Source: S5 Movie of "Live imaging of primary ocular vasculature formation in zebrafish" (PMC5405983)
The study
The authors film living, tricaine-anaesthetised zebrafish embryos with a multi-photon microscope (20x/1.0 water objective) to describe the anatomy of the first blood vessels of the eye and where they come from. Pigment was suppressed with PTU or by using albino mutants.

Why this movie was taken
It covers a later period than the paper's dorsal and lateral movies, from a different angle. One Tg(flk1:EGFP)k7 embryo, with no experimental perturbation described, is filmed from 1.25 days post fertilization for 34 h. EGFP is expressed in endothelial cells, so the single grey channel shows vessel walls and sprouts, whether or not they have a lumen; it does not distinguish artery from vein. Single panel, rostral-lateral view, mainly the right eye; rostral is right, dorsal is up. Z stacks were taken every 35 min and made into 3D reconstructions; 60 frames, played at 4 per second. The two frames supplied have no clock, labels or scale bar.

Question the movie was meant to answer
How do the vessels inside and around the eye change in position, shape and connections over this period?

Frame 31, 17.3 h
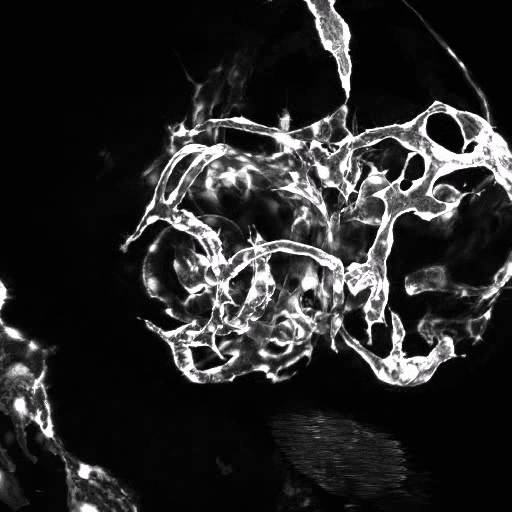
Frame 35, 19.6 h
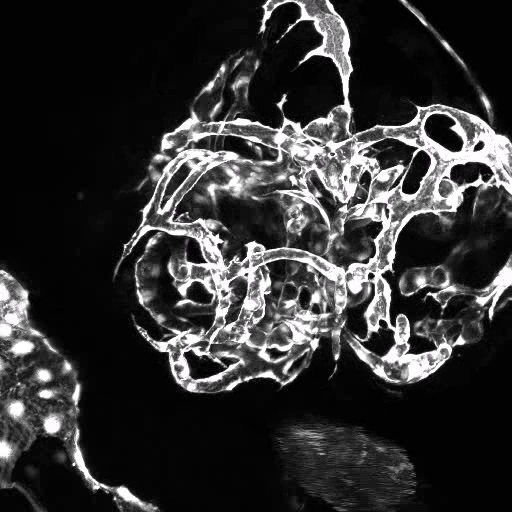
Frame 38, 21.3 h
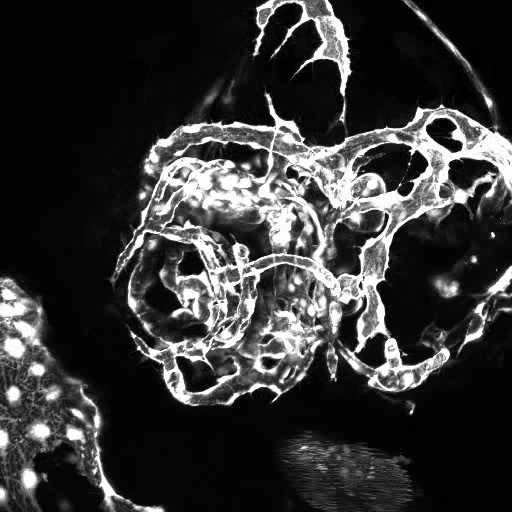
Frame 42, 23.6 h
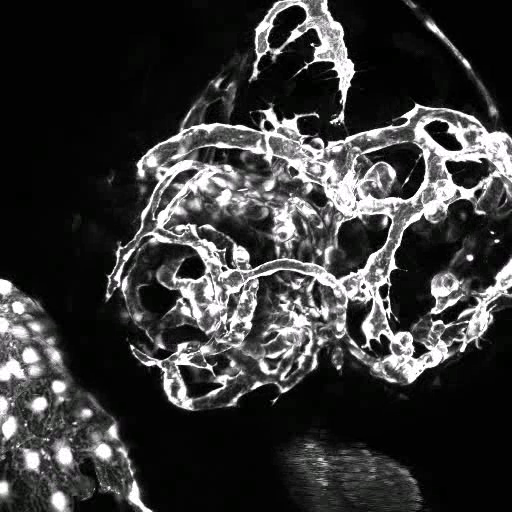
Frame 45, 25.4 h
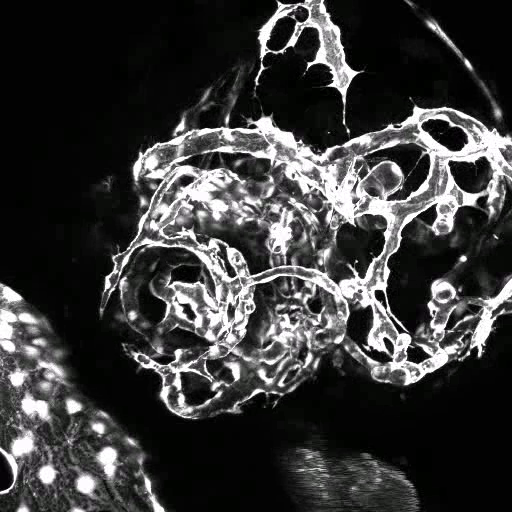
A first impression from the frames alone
Blind lumens in different places change volume in the same short window, in opposite directions. Frames: between 19.6 and 21.9 h the swollen trunk peak collapses, the opposite-eye blunt tube swells and then becomes a compact knot, the sac inside the rostral trunk loop stays inflated or enlarges, and the caudal dorsal trunk looks broader and smoother. The eye's appearance and brightness also step between 20.2 and 21.3 h. Inference: this could be one hydraulic event, with fluid released from blind ends into a newly open conduit, rather than independent blebs. Mixed signs argue against a simple global pressure drop. A stage or focus adjustment could exaggerate the step.

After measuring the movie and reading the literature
Apparent linked vessel swelling coincides with image shift
In one zebrafish embryo two of four swollen or widening head vessels abruptly shrink about half an hour apart, but the whole image also shifts then, and nothing shows that fluid passed between them.

The idea needs true volumes, a tracer or flow record, and an acquisition log. None is available, so fluid exchange between these vessels is untested. What can be tested is whether the changes in the projections are abrupt, simultaneous and opposite in sign, and whether the image itself moved.

Of four named lumens in one embryo, two change abruptly and both shrink. The swelling on the dorsal trunk falls from 1079 to 509 px in projected area between frames 35 and 36. The blunt tube of the opposite eye, which had grown slowly from frame 30, falls from 1379 to 570 px one interval later, and is a compact ring once sharp again at frames 39-40. It later enlarges. None of the four swells abruptly: the sac in the rostral loop changes shape from frame 30 to 53 (by eye), and the caudal trunk widens from 11 px at frame 31 to 31 px at 49, with at most a small rise at 38. Opposite signs are therefore not supported.

The whole image shifts in the same window. Patches moving at least 4 px number 12 of 163 at frame 36, 75 of 135 at 37 and 97 of 137 at 38, the highest of the 32 intervals tested. Fifty-two of 110 blocks have their largest change at 37 or 38. S6, from the same stacks, shows the same step. The opposite eye blurs and the imaged eye briefly brightens. A similar shift occurs at frame 45 (77 of 161).

Some results go against a purely technical reading. The trunk swelling collapsed before the shift. A simple in-plane tilt fits badly at frame 38 (56 of 137 patches within 2 px). A physiological event could have moved the animal. The cause of the shift is therefore unknown. I infer, at about 0.7, that the impression of multi-site coordination comes from this shift laid over unrelated changes; I give 0.10 to one shared hydraulic event.

The passages I read do not mention this, and Figs 7 and 8 skip the window; Fig 1 has no time course. The nearest paper opened, PMC3795766, reports lumen collapse in a perfused eye vessel after flow rerouting. Collapse during brain pruning (PMC3419171) and transient kugeln (PMC10110397) are further ordinary counterparts. Only the near-coincidence of two collapses in one embryo is left, and S1 and S3, viewed on a few sheets at younger stages, cannot test it.

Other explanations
A. One hydraulic event, blind ends emptying into a new conduit (about 0.10). For: 2 of 4 lumens shrink in adjacent intervals and the trunk is about 4 px wider at 38. Against: trunk widening precedes and outlasts the window, no opening or transfer is seen; opposite signs are not supported because 0 of 4 swells abruptly. B. General fall in cardiac output or pressure (about 0.08). For: both abrupt changes are shrinkage. Against: trunk keeps widening and sac stays open; the striped ventral patch, inferred to be the beating heart, looks similar throughout, but rate was not measured. C. Entirely imaging, no real shrinkage (about 0.05). Against: peak collapse occurs at 36 with little image motion (12/163 patches); opposite-eye structure is compact when sharp again. D. Cause unresolved or other, including two local kugel-like cysts or blebs resorbing and a twitch that moved the embryo (about 0.07 as a separate coordinated alternative); identity of the bulbs is untested.

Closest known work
Nearest opened: PMC3795766 (passages): in the zebrafish eye the dorsal CrDI lumen collapses at about 40 hpf after the NCA connects and flow is rerouted. Same: a lumen collapses near new eye-vessel connections. Differs: perfused segment at one site, earlier stage, flow imaged. PMC3419171 (opened, passages): midbrain segments thin and collapse; lower heartbeat, including by tricaine, increases collapse. Differs: pruned segments. PMC10110397 (opened, passages): kugeln, transient spherical abluminal protrusions on cerebral vessels, not flow-driven. Differs: no timing across sites. PMC7603353 (opened, passages): flow-dependent endothelial blebbing. PMC6680135 (original kugel paper): could not be opened. PMC4401649, PMC11841990: abstracts only. Left as new: only the near-coincidence of two bulb collapses in one embryo, which is not distinguishable from chance here.

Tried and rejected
Repeated or spliced frames: no near-identical pair. Pure XY drift: insufficient, correlation stays low after registration. Simple in-plane affine tilt/stretch: tested and fits poorly at 38, 56/137 patches within 2 px, so my earlier wording 'tilt' is withdrawn. Uniform brightness step: rejected, opposite eye dims while imaged eye brightens at 38. First block count over frames 26-50 (37 of 108) was mixed with an early trend; repeated over 30-57 it gives 52 of 110. Midline top sprout: width rises 15 to 43 px over frames 12-25 then falls to 34 by 29, a bulb changing outside the window. Cross-correlation of bulb volumes, requested by the first reader, was not done: only projections exist and the sac was not segmentable. Trunk width at frame 26 is a segmentation outlier. Early discontinuities in S1 and S3 not pursued.

